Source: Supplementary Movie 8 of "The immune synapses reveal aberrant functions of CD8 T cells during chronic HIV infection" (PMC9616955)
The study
The authors place CD8 T cells purified from the blood of HIV-negative people and people living with HIV on glass-supported planar lipid bilayers that mimic a target cell surface, and film the contact each cell makes. The bilayer carries anti-CD3 antibody, which engages the T-cell receptor complex, and ICAM-1, the ligand of the integrin LFA-1.

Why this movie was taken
It is part of the basic description of how single cells behave on the bilayer. It shows one human CD8 T cell in bright field (transmitted light, grey), in a single panel. There is no fluorescent marker here; the anti-CD3, ICAM-1 and reflection images of the same cell are in a companion movie. The donor's infection status is not stated for this cell. Images were taken on a confocal microscope with a 60X objective at 37 °C, every 2 min for 30 min (16 frames). No clock or scale bar is printed.

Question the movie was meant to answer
How do the shape, outline and position of the cell change, if at all, during its time on the bilayer?

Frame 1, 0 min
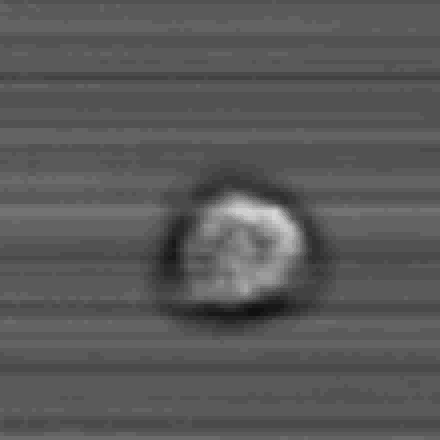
A single human CD8 T cell hovers over a fluid lipid bilayer standing in for a target cell. Anti-CD3 in the bilayer can engage the T-cell receptor complex, and ICAM-1 the integrin LFA-1. In other work, receptor signalling through Lck, ZAP-70 and LAT drives actin polymerization at the cell edge and switches LFA-1 to its high-affinity state, so the cell flattens and stops crawling. Receptors first gather in microclusters, which can merge at the centre of an integrin ring (PMC7177831) or remain as several foci. If the contact loses its symmetry, the cell polarizes and moves as a kinapse. Here, with no label, outline and position are the readouts of which behaviour it adopts.

The cell is compact, a slightly angular, rounded body with no long protrusion or trailing uropod. Refraction makes one margin bright and surrounds the body with a dark border, which suggests that it still stands tall, though focus also affects this. The uneven interior probably reflects the nucleus, organelles and surface folds. The companion reflection image of this cell shows no close contact at this time and only a faint anti-CD3 signal beneath it, so it has probably just settled and has not yet built a synapse.

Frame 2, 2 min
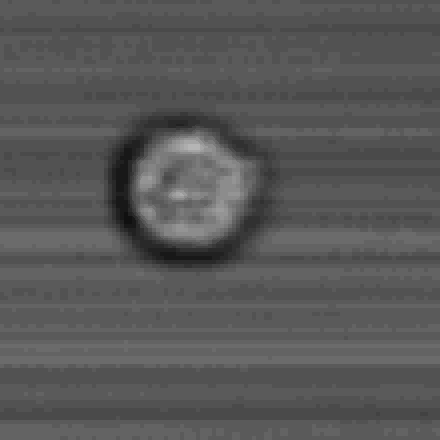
The cell has not yet attached firmly. In two minutes its whole body shifted by roughly two-thirds of the diameter of its bright part, so nothing held it at one spot. The companion reflection image at this time shows close contact only as a small patch, less than a tenth of the area of the bright body, with a little anti-CD3 gathered nearby. So little adhesion leaves crawling with poor grip, and passive sliding or rolling of a loosely settled cell is the more likely cause. Stage drift is also possible, as there is no fixed landmark over this interval.

The cell also rounded up as it moved: its angular outline became nearly circular, apart from a small blunt corner on one flank, and the dark border became more even. No broad lamella or uropod is visible, so there is no sign of a polarized kinapse. The bright body is not clearly wider, so spreading has not begun. The evener border suggests a more symmetric cell, though a focus change could contribute. The small patch is probably the first site where surface projections have met the bilayer and receptor bonds have begun to form.

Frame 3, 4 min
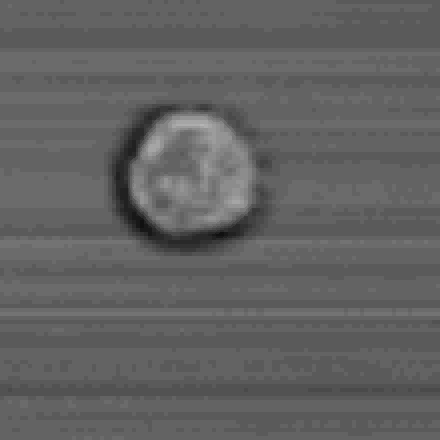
The cell has braked and landed. Its body moved only about an eighth of its diameter in these two minutes, against roughly two-thirds in the interval before. Over the same interval the companion reflection image changes from one small patch to a continuous, nearly round contact about as wide as the body, with ICAM-1 and scattered anti-CD3 clusters gathered under it. LFA-1 gripping ICAM-1, promoted by T-cell receptor signalling, would explain both the arrest and the fast growth of the contact.

The blunt corner has merged into a fuller, rounded flank, as if cortical actin had pushed the neighbouring membrane outward or the small protrusion had been drawn back. The dark border thinned, most clearly on that flank and the adjoining upper margin, which fits a cell starting to flatten there, and the bright body is slightly larger. The interior texture has rearranged, so contents or surface folds are probably still moving. No leading lamella or uropod is visible. The round contact, with its receptor clusters still dispersed, looks like an early synapse rather than a kinapse.

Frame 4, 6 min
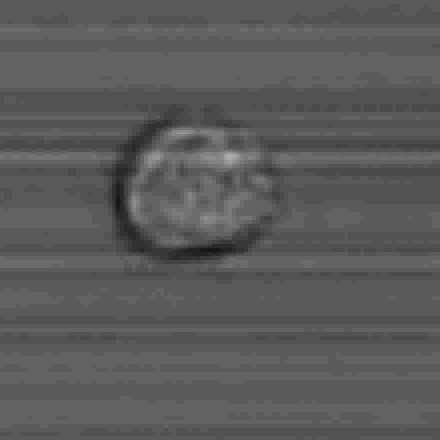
The cell is spreading. In bright field its body has lengthened mostly on one side: the flank whose dark border had already thinned has pushed outward, so the body is nearly a fifth longer in that direction and little changed across it. The spreading beneath is less lopsided. In the companion reflection image the contact has grown by about 60% in two minutes and reaches past the body on almost every side, as a polygon with pointed lobes and a cleft at the lower margin. Arp2/3-driven actin growth, with LFA-1 gripping ICAM-1 beneath the advancing membrane, would probably drive this, leaving a thin lamella that bright field barely registers.

The bright body has also dimmed and its interior looks more granular, with the border faint along the expanding side but still strong on the opposite and lower margins. A thinner cell refracts less, so this fits flattening, although focus could contribute to the dimming.

The body shifted by about a tenth of its diameter. Lobes on several sides and no uropod argue that the body's asymmetry is an uneven stage of synapse spreading, not kinapse polarity.

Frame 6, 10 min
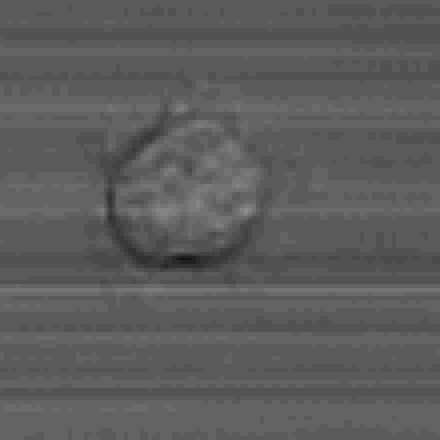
The cell is building a broad, many-sided contact and has become anchored. Its body has evened out: the visible flank that led at 6 min drew back slightly by 8 min, while the opposite and lower margins moved outward. Beneath it the membrane did not withdraw. The companion reflection image shows the contact still advancing past that same flank and all round, to more than twice its 4 min area, in several lobes. The thick body and thin lamella are therefore moving separately, and the body's small retreat does not mean that the edge let go. Actin growth around the perimeter, with LFA-1 holding each lobe, probably drives this.

The body's centre shifted by only about a sixteenth of its diameter over these four minutes. The body has dimmed further and its border has thinned on the formerly dark side, as expected if cytoplasm spreads into a flatter cell, though focus could contribute.

One upper margin of the body is now straight, ending in corners, perhaps where cortex is taut between adhesion sites. In the companion, anti-CD3 is denser toward the centre but stays in separate clusters, so no mature synapse has formed.

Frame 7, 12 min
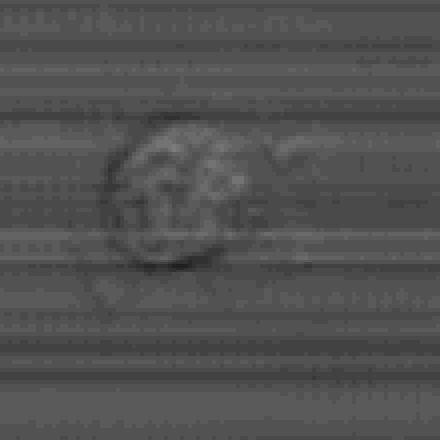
The cell is anchored and its thin lamella has become visible. A curved bright-and-dark streak, about a third of a diameter long, has appeared just beyond the flank that led the earlier expansion. It lies along the outer rim of the contact seen in the companion reflection image, so it is most likely the raised edge or a ruffle of the lamella. Faint marks beyond the lower corner, on the other side of the cell, also lie inside that contact. The lamella therefore reaches out on several sides, and the streak is no sign of one-sided polarity. The contact is now about two and a half times its 4 min area, and over twice the area outlined by the body.

The body's centre moved only about a twentieth of a diameter. Its straight upper margin has bowed into a curve and its corners have softened, so the taut stretch of cortex I proposed was short-lived; local actin growth or a release of myosin tension could explain this.

The body's contrast is lower and its interior patchier, consistent with further flattening, although the whole field also darkened.

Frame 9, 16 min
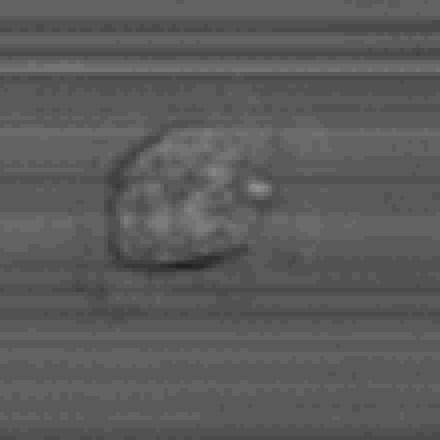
The cell holds a stable lamella while its body keeps reshaping above it. The body's centre moved only about a twentieth of a diameter in four minutes, and the companion reflection image shows the contact at the same area as at 12 min, so outward growth has levelled off without withdrawal. The body's outline stayed rounded at 14 min, then by 16 min the side opposite the earlier leading flank had become flatter, meeting a straighter lower margin at a blunt corner. Actomyosin tension between adhesions could produce this. The lower border is also crisp beside a cleft in the contact, where little lamella softens the body's slope.

The streak seen beyond the flank at 12 min was gone by 14 min, when a faint patch lay further along the same side. The contact still covered both places, so a ruffle or fold probably came and went on a lamella that persisted. Faint patches remain there and beyond the blunt corner, within the contact.

A compact, refractile spot now sits at that flank, over the lamella rather than outside the cell. It could be a membrane fold, a small bleb, a vesicle or attached debris; nothing here identifies it as secretory.

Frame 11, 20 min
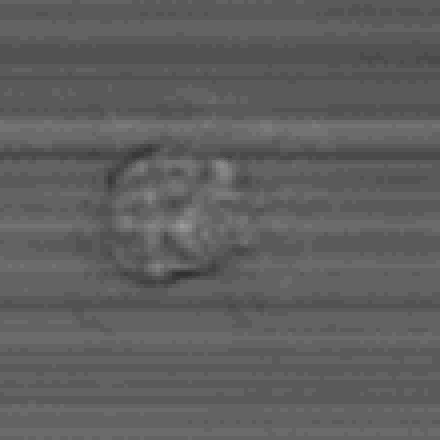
The cell body is gathering itself inward while the lamella beneath stays spread. Between 16 and 18 min the former leading flank of the body drew inward, and by 20 min the body is about a tenth narrower; its blunt lower corner has become a curve. The companion reflection image shows no matching loss: the contact area is unchanged within a few percent. The narrowing is thus probably cytoplasm and cortex pulled toward the centre by actomyosin tension, and the contact has not shrunk.

The body's centre moved about a twelfth of a diameter toward its lower margin, while the middle of the contact moved far less. The body seems to lean over a held contact rather than creep, and there is no sign of a kinapse.

The refractile spot at the flank was gone by 18 min, when another briefly appeared just outside the lower corner and had faded by 20 min. The second spot lay on a lobe of the lamella that was already in contact with the bilayer, so a membrane fold, ruffle or small bleb there is more likely than passing debris. The interior remains coarse and keeps rearranging.

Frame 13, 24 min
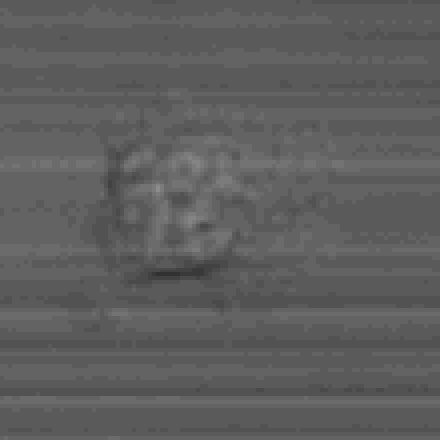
The cell remains anchored, and its lamella is changing shape without changing size. The body's lower border drew back slightly from the lower margin, reversing about half of its shift by 20 min, so the body is probably swaying over a held contact. Beneath it, the companion reflection image shows the same contact area, but by 24 min the lobe at the lower corner has lengthened by about a tenth of a body diameter and narrowed at its neck. Bright field shows only a faint patch there, well clear of the body. Local actin growth at the tip, with withdrawal of the lamella beside the neck, could reshape the lobe this way.

By 22 min the curved lower margin of the body had straightened, and it stayed straight at 24 min. The crisp border at the upper shoulder broke up over the same period, so the cell probably slopes more gently there, unless focus changed.

A small dark interior feature holds nearly the same position from 22 to 24 min, which argues against rolling. Faint texture beyond the former leading flank and above the cell coincides with the contact and is the thin lamella. It is broad on several sides, so the longer lobe is not yet kinapse polarity.

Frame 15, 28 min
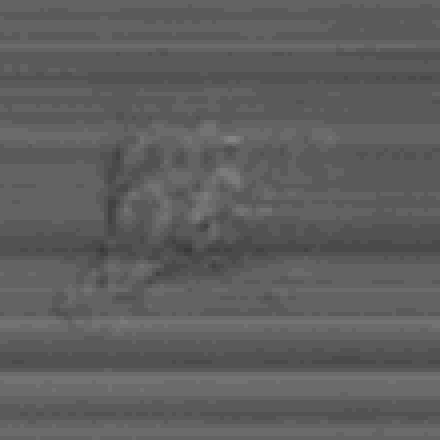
The cell body is drawing out over one lobe of its lamella, so its visible shape becomes polarized while its contact stays broad. By 26 min the body tapered into a narrow corner opposite the former leading flank, with a slanted lower margin. By 28 min this extension appeared to reach about a third of a body diameter farther out and looked broader and fainter.

Most of that reach is not new ground. In the companion reflection image the lobe's tip stands almost where it was at 24 min, so cytoplasm, folds or ruffles have probably made an existing lobe thick enough to see. Total contact has grown slightly, by under a tenth, and lamella still extends widely past the opposite flank.

The body did not travel: a small dark interior feature stayed put, and the middle of the contact hardly moved. A retraction fibre left by a departing cell is therefore unlikely. The lobe could be a stalled protrusion or a uropod-like region drawn out by myosin contraction; shape alone cannot decide. A broad contact that stays in place is not a kinapse, though loss of symmetry can precede movement in other T cells (PMC7049817).

The lower border also became more diffuse, perhaps from thinning there.

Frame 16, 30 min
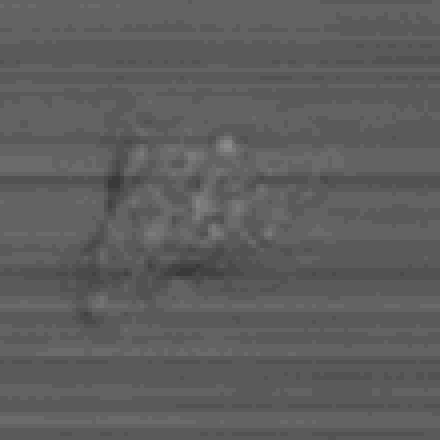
The cell ends the movie spread and anchored, with one long lobe. The visible extension looks shorter by roughly a fifth of a body diameter, narrower, and points more steeply below the body, with a dark rim and small bright spot at its tip. Little membrane has actually let go: in the companion reflection image the lobe keeps nearly its full length and has swung to the steeper angle, and the contact area is almost unchanged. Thick cytoplasm or folds probably redistributed within the lobe, unless focus changed, and contraction by myosin could have done this.

The dark interior feature is faint now but lies at most about a tenth of a diameter away, so the lopsided shape has not become travel. Granular texture beyond the opposite flank matches the lamella in contact there.

Overall, the cell moved before it adhered, landed by 4 min, spread a lobed lamella until about 12 min and then held it while the body reshaped. In the companion, anti-CD3 has concentrated toward the centre in several clusters, without clearing ICAM-1 from between them. That pattern is the multifocal synapse named by the authors, neither a bull's-eye nor a kinapse.

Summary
A CD8 T cell on this bilayer can bind anti-CD3 through its T-cell receptor complex and ICAM-1 through LFA-1. In other work, receptor signalling drives actin growth and activates LFA-1, so the cell stops and spreads. Its receptor clusters may merge into one centre or remain as several foci, and loss of symmetry can restart movement as a kinapse (PMC7049817).

Here the cell began compact and refractile and shifted about two-thirds of its diameter by 2 min, while the companion reflection images of the same cell showed almost no contact. By 4 min it had braked over a round contact as wide as its body. It then spread a thin, lobed lamella, and by 12 min the contact was about 2.5 times its 4 min area. The area then stayed nearly constant, rising by under a tenth at 28 min. The body, which dimmed as it flattened, kept changing its margins above this held contact. From 26 min it tapered over one lobe that had been present since about 10 min and had lengthened by 24 min.

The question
The cell moved early, was arrested by about 4 min and stayed anchored, with only small sways of its body. Its body outline went from rounded (0–4 min) to lopsided (6 min), more even (8–14 min), irregular (16–24 min) and tapered (26–30 min). Its true outline was larger: a stable lamella covered more than twice the area of the visible body from 12 min on. Bright field shows it only as faint streaks and patches, such as the streak at 12 min, the spot at 18 min and the texture at 24–30 min, all of which lie on the contact.

The cell formed no kinapse. In the authors' kinapse example the body travelled more than a diameter, while here the contact's centre moved less than a tenth of its width after 8 min. Bright field alone cannot show receptor pattern; the companion shows dispersed anti-CD3 clusters denser toward the centre, the multifocal synapse named by the authors. Drift at 0–2 min cannot be excluded, focus may exaggerate the dimming, and one cell of unknown infection status supports no group comparison.

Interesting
1. The body and lamella behaved separately. The body leaned to one side at 6 min, narrowed at 20 min and tapered at 26 min, yet the contact was first spreading on almost all sides and then stable. Body outline is therefore a poor measure of synapse size or polarity. High confidence; a membrane dye with fast 3D imaging would show how cytoplasm shifts above the contact.

2. The late extension was mostly an existing lobe becoming visible. Its tip hardly advanced from 24 to 28 min and did not pull back by 30 min, but it swung to a steeper angle. I am confident of this, but not of whether the lobe is a stalled protrusion or uropod-like. Imaging F-actin, myosin and phosphorylated ERM proteins, and longer filming, would separate these.

3. Arrest coincided with the first broad contact, between 2 and 4 min, and preceded most of the spreading. Adhesion may therefore stop the cell first, with actin growth enlarging the synapse afterward. Moderate confidence, given 2 min sampling and possible early drift. Fiducial beads, calcium imaging, and bilayers lacking anti-CD3 or ICAM-1 would test it.

